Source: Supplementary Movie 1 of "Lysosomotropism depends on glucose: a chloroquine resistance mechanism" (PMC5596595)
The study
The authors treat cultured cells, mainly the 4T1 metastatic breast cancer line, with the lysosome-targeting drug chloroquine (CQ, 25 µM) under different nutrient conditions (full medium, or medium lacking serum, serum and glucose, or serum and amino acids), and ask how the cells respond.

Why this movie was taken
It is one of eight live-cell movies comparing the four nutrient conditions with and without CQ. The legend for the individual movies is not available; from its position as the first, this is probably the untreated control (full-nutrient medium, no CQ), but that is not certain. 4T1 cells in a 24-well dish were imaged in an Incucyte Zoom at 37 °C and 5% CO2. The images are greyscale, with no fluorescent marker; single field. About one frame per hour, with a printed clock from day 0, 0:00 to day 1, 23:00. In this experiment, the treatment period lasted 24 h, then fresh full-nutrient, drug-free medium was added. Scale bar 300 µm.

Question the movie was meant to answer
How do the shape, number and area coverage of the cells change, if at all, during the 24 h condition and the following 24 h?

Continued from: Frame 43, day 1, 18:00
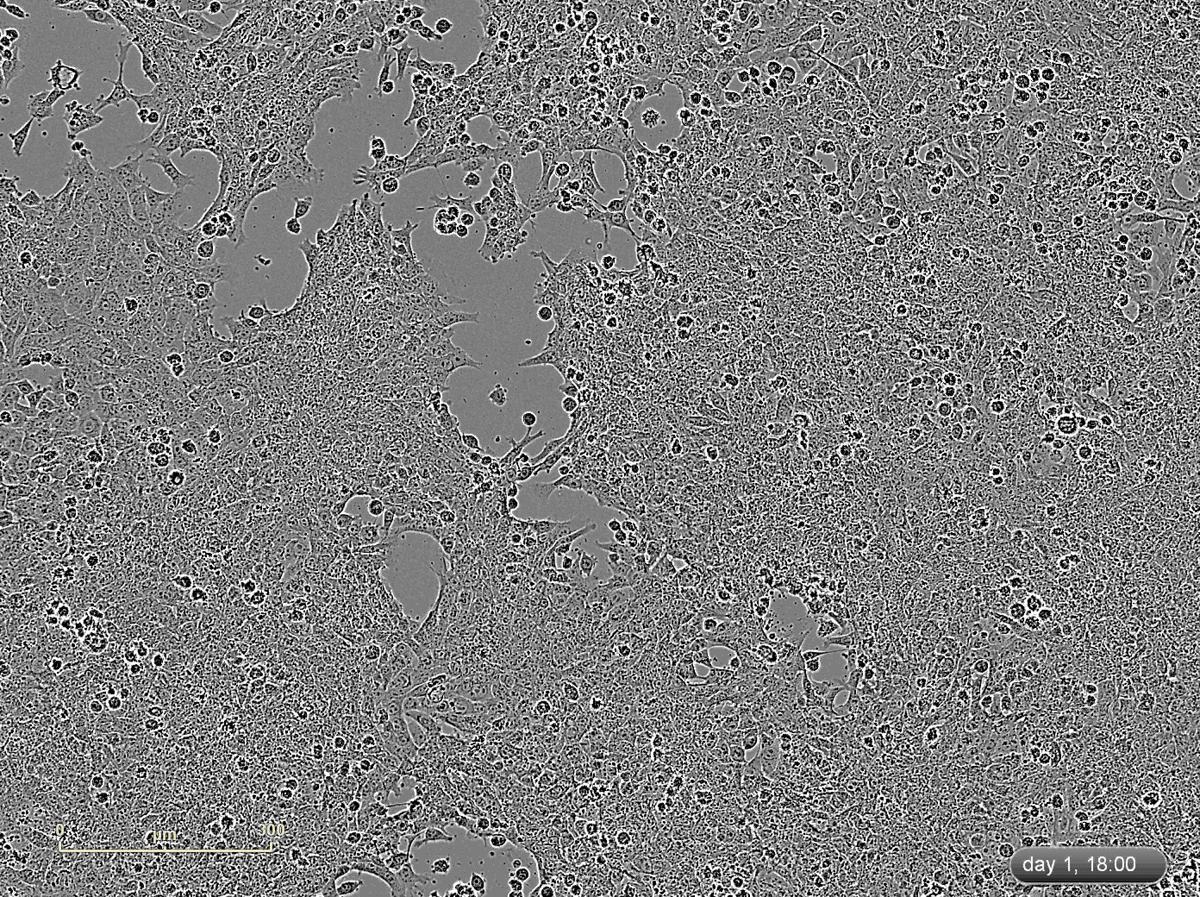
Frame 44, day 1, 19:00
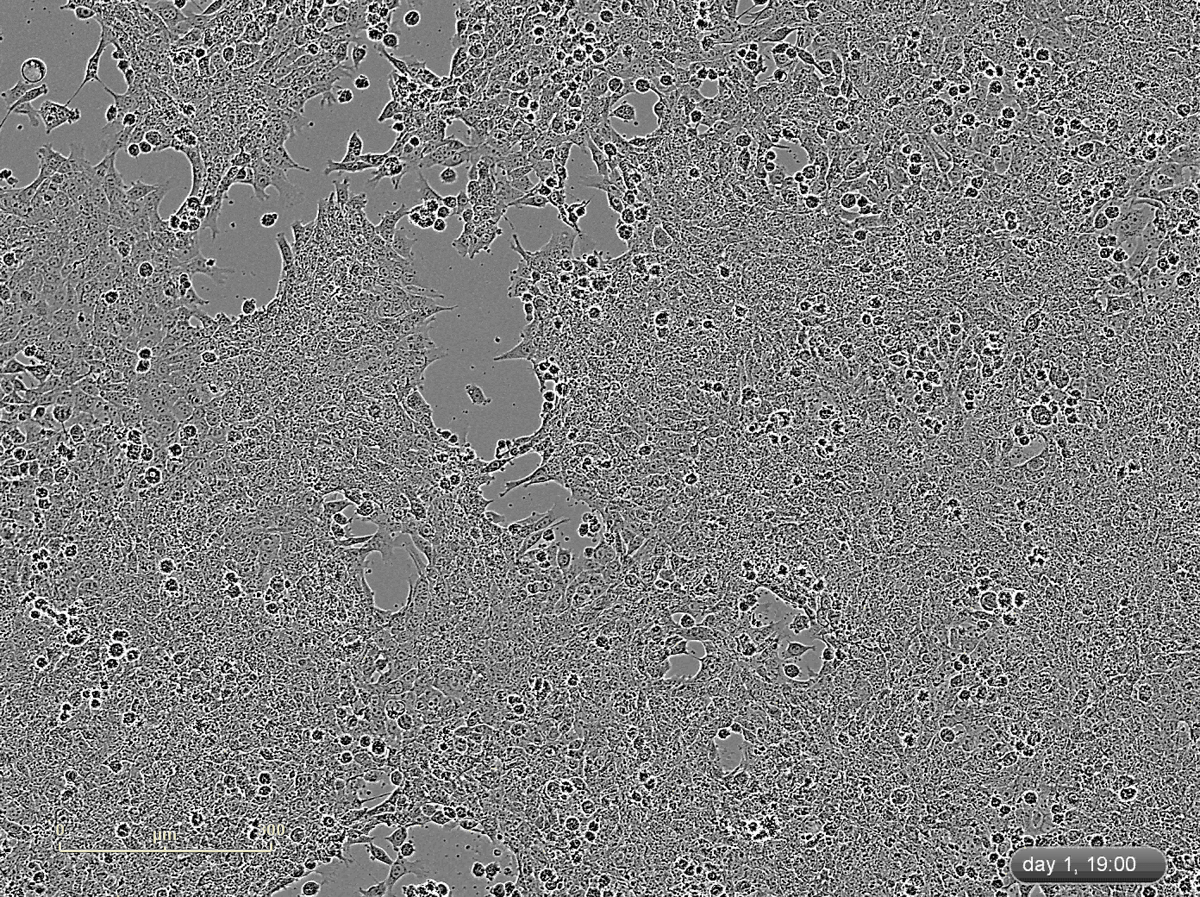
The 4T1 sheet is still crawling and pulling at once, and one hour brings little net gain, with cover still about 93%. The field jumps again by roughly 30 µm, so only shape changes relative to neighbours count. Broad, thin protrusions advance into the upper-left passage, and the left sheet's margin now reaches the compact cluster above the central gap. The oval between the left and lower-central sheets narrows further. In the right-hand sheet, the slit beside the large dark round cell reopens as a smooth-edged hole, so its earlier near-closure was temporary; another small hole opens near the bottom, probably where contacts yielded to tension.

The lone clump in the central gap becomes elongated, which suggests it is alive and regaining grip. At the upper left, a jagged, hollow-looking cell seems to have become a large clear sphere, possibly membrane blistering or swelling before death. Nearby cells stay attached, so any loss is local.

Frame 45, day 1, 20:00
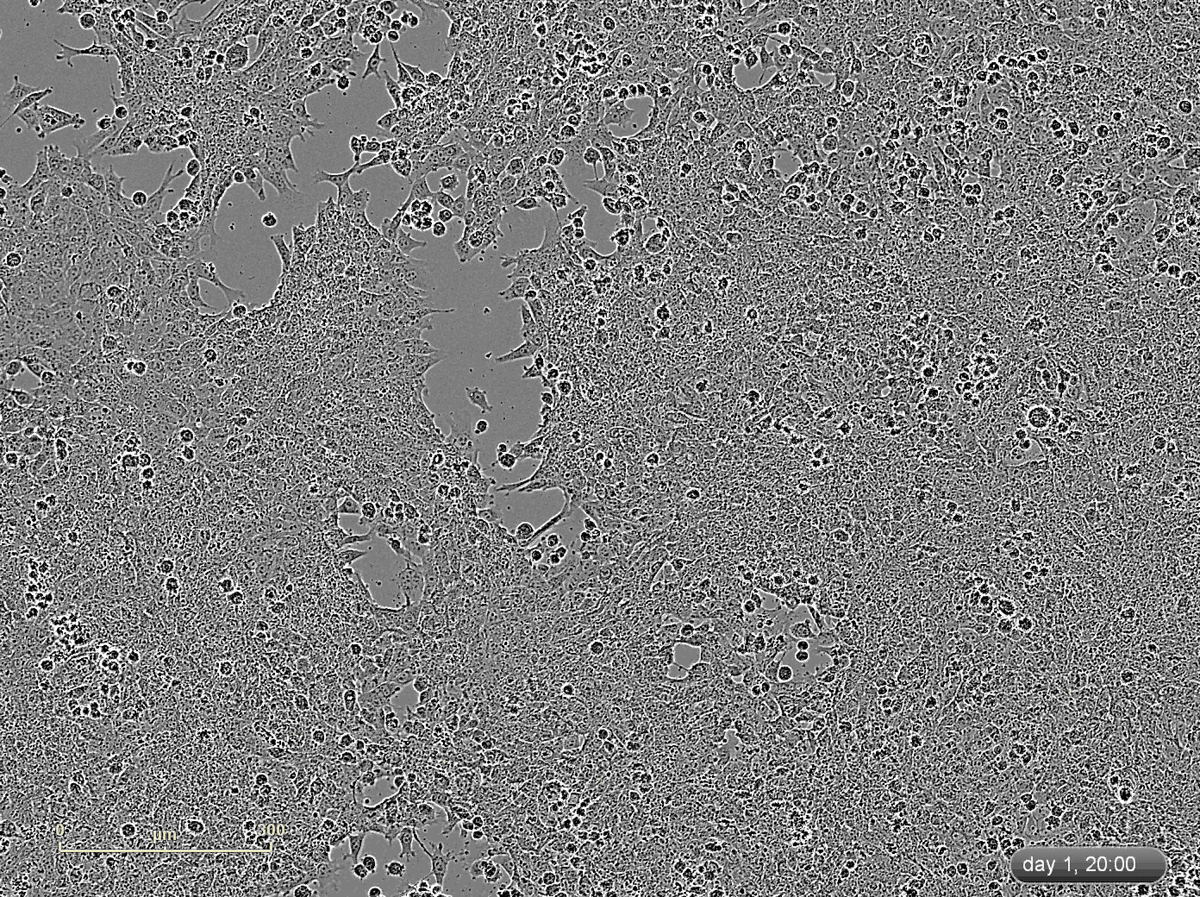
The 4T1 sheet is still sealing internal holes while cells rearrange at its open margins, and cover reaches about 94%. Near the bottom, bordering cells nearly close the small hole that opened at 19:00, and spread cells fill the upper part of the lower-right hole. In the upper gap, a tapered cell now links the left sheet to the strand above. The central gap barely changes. The round and spindle-shaped cells at its lower end shift, leaving mostly round cells there, but they still separate it from the taut-edged pocket below, which shrinks as cells divide it, probably by crawling in from its margins.

The hole beside the large dark round cell shrinks slightly, and that cell stays whole. To its upper left, a cluster becomes a prominent clump of small round bodies, through apoptotic blebbing or loosening of live cells. The large clear sphere at the upper left has gone, which fits rupture or detachment, but its neighbours stay attached. The lone elongated cell persists, so its regained grip has held.

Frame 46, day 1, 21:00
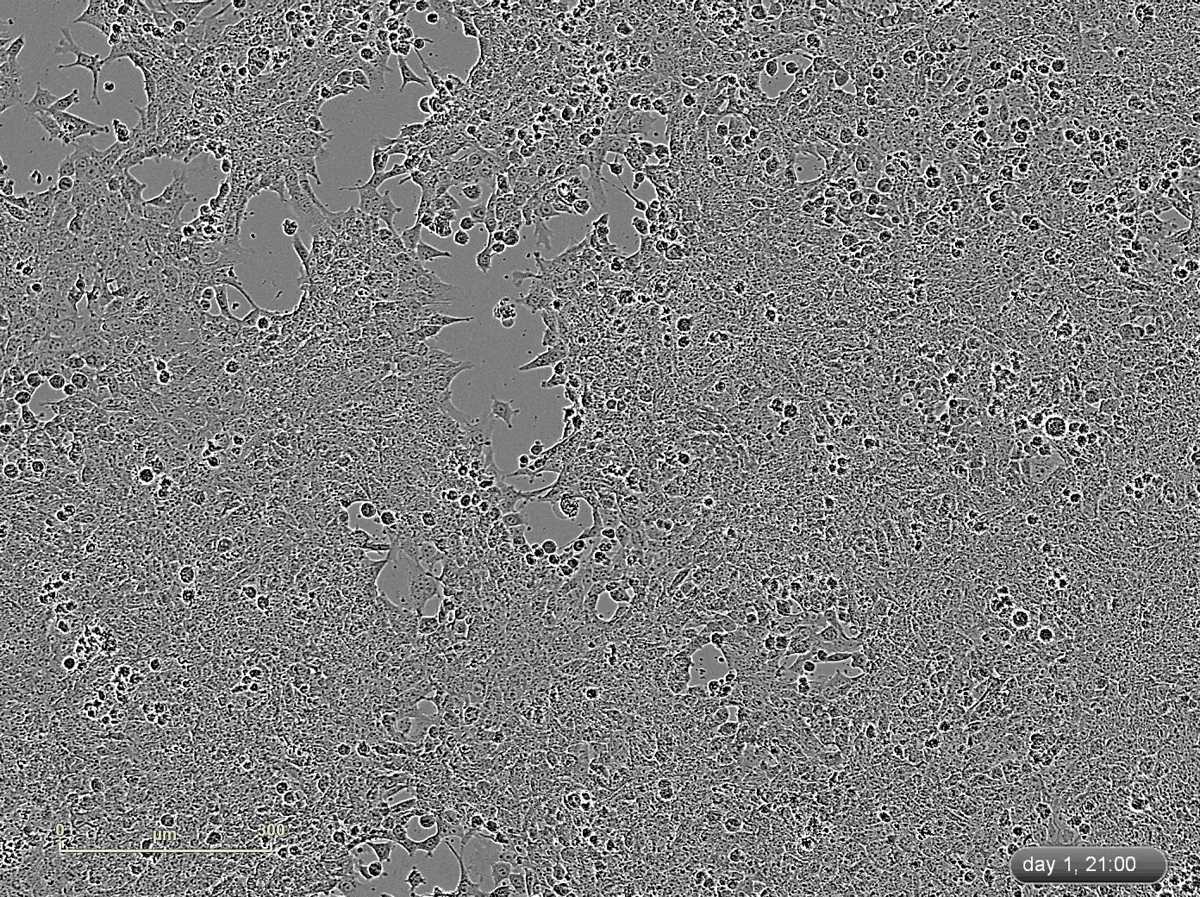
The 4T1 sheet is sealing its internal holes, mostly by spreading thin, flat cells, and cover approaches 95%. The whole field jumps again by about 30 µm. Thin cells cover most of the oval between the left and lower-central sheets, the hole beside the large dark round cell and part of the lower-right hole. Coverage this fast fits lamellar spreading better than division. In the upper gap, the strand's margin meets the left sheet, enclosing the passage between them as a smooth-edged oval. A small round hole opens below the central pocket, probably through local contraction.

The prominent clump to the upper left of the dark cell is much less conspicuous, so its cells may have respread, although loss of dead cells would look similar. In the central gap, the lone cell is now stellate and still spread. A granular, lobed cluster nearby is probably dying or detached. The surrounding sheet stays attached.

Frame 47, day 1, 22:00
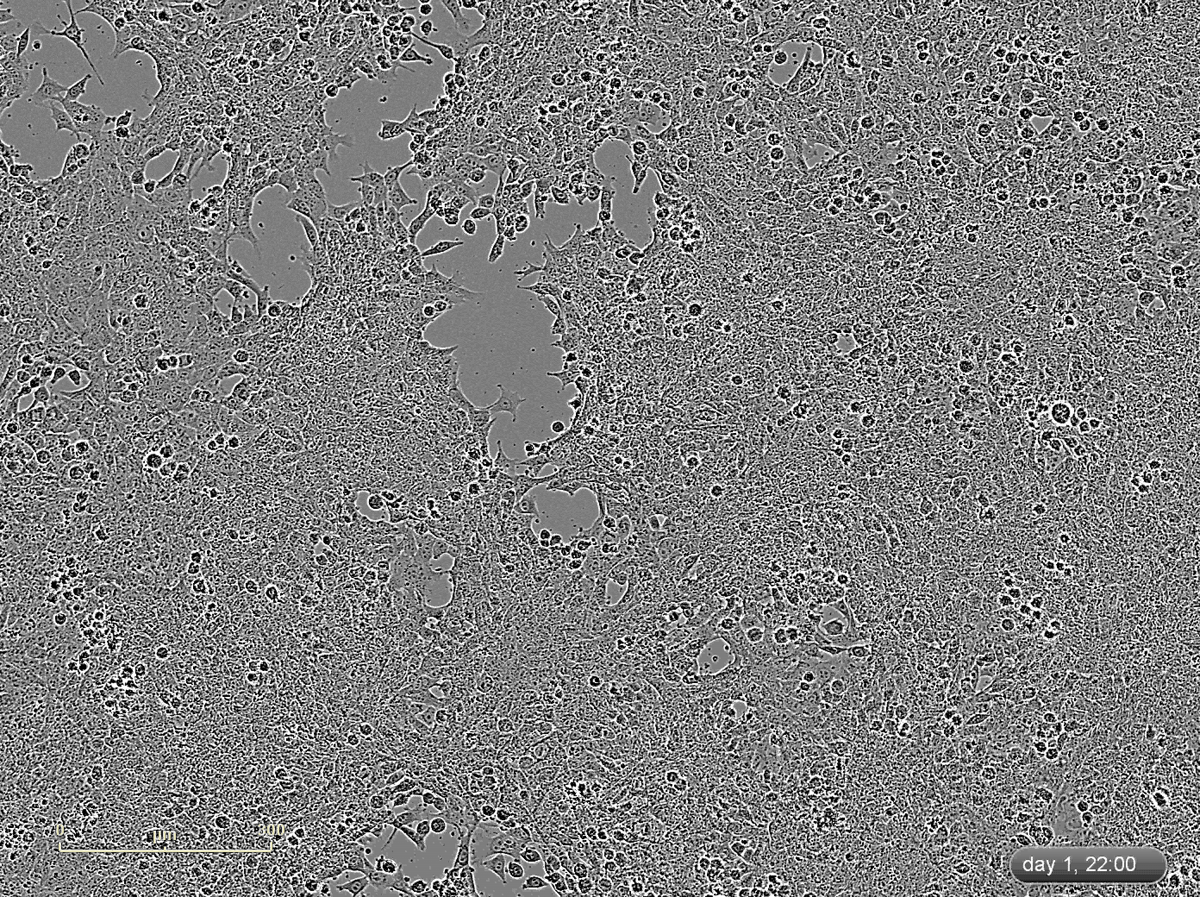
The 4T1 sheet is still turning over and reshaping near confluence, with cover unchanged at about 95%. In the lower right of the sheet, two large round cells are replaced within the hour by smaller round bodies; the lower one leaves an adjacent pair, so these are good candidates for mitosis, although fragmentation of dying cells could look similar.

Thin cells fill more of the lower-right hole and the oval between the left and lower-central sheets, and the small hole below the central pocket narrows, as crawling continues. Against this, a thin cell withdraws at the upper end of the central gap, opening a tall, smooth-edged bay, probably through contractile pull, so gains and losses cancel over the hour.

The lobed, granular cluster has gone from the central gap, which supports detachment or death, and the pocket below loses its granular round cell too. The stellate cell appears to have joined the left sheet's margin, so its recovery has held.

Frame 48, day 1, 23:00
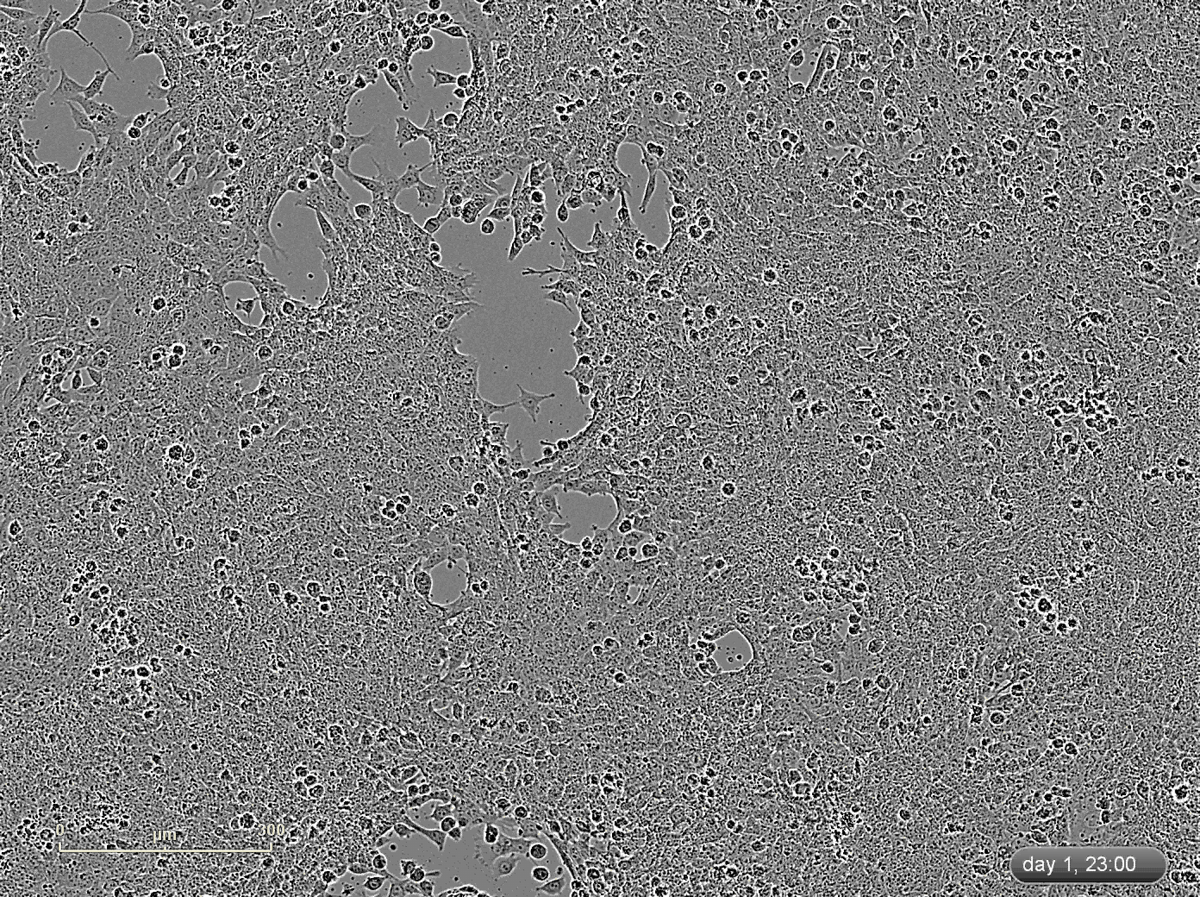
The 4T1 sheet ends the movie still crawling, contracting and turning over, with cover at about 95%, up from roughly a quarter at the start. After allowing for another field jump of about 25 µm, spread cells fill most of the lower-right hole and of the small hole below the central pocket. The oval between the left and lower-central sheets reopens as a clear, smooth-edged hole, so its thin cover was transient.

The large dark round cell in the right-hand sheet no longer looks whole; an irregular, granular clump occupies its place, probably through death, although neighbours may contribute. Nearby, a round cell lying in an opening gives way to two small adjacent bodies, a candidate division that hourly frames cannot confirm.

Sustained expansion, flat shape and only local loss, with no more than a modest quickening after 24 h, fit a fed, drug-free culture. Cell number probably rose, but cover alone does not measure it.

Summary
4T1 carcinoma cells grip the plastic, probably through integrin adhesions, crawl on actin-driven protrusions, and stay joined to neighbours as division adds cells behind advancing margins. From day 0, 0:00, when sparse islands covered roughly a quarter of the surface, marginal cells spread and linked the islands into a network by 6:00. Cover reached nearly half by 12:00 and about 60% by 18:00. The central and right-hand populations met around 20:00–21:00, and cover was about 70% at 24 h. In the two hours after the scheduled medium change, cover rose about three percentage points per hour, against one to two just before, mainly because cells withdrew less; gains as fast had occurred on day 0. The left and lower-central sheets fused around day 1, 5:00–7:00, then partly reopened and refilled as contractile tension competed with crawling. Cover reached about 80% by 4:00, 86% by 7:00, just over 90% by 16:00, and about 95% at 23:00, with a few gaps left. Packing tightened without the sheet thinning, so division probably supplied much of the gain. Round cells persisted throughout; some respread, a few probably died, and others may have divided.

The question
The movie answers this partly. Area coverage is clear: cells covered about 24% of the field at day 0, 0:00, 70% at day 1, 0:00 and 95% at day 1, 23:00; the slower late gain fits less free surface. Shape is also fairly clear: most attached cells stayed flat, becoming smaller and more crowded in the sheet, with spread or spindle-shaped cells at open margins and no culture-wide rounding, retraction or vacuolation. Number almost certainly rose, since a larger area became more densely packed, but cells were not counted and field shifts changed the sampled area. The condition is unconfirmed, but the behaviour fits fed, drug-free cells. Two other wide-field movies of the set start at similar cover: one (Supplementary Movie 3) reaches only about 50% at 24 h and 80% at the end, and the other (Movie 5) rounds up and falls to about 20%. The three fields jump together at 24 h, as expected from handling one plate.

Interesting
First, smooth-edged holes repeatedly opened and refilled inside the sheets; the oval between the left and lower-central sheets nearly closed by day 1, 21:00–22:00, then reopened by 23:00. This could mean that tension and adhesion sit near balance. The cycling is clear, its cause uncertain; imaging every few minutes with myosin II inhibition or laser cuts would test it.

Second, the central gap outlasted most others, and parts of its margins barely advanced. It was also the largest gap, so size alone may explain much of this; contractile edges, few leader cells or poor local substrate could add to it. I am moderately sure of the delay, allowing for field shifts; actin and adhesion reporters, plus a wider, registered field, would help.

Third, round cells persisted on and between the sheets, with different fates: some seemed to respread, others became lobed or vanished. They may mix mitotic, weakly attached and dying cells. The mixture is likely, individual fates uncertain; a histone reporter with a caspase-3/7 dye, imaged every 5–10 minutes, would separate them.

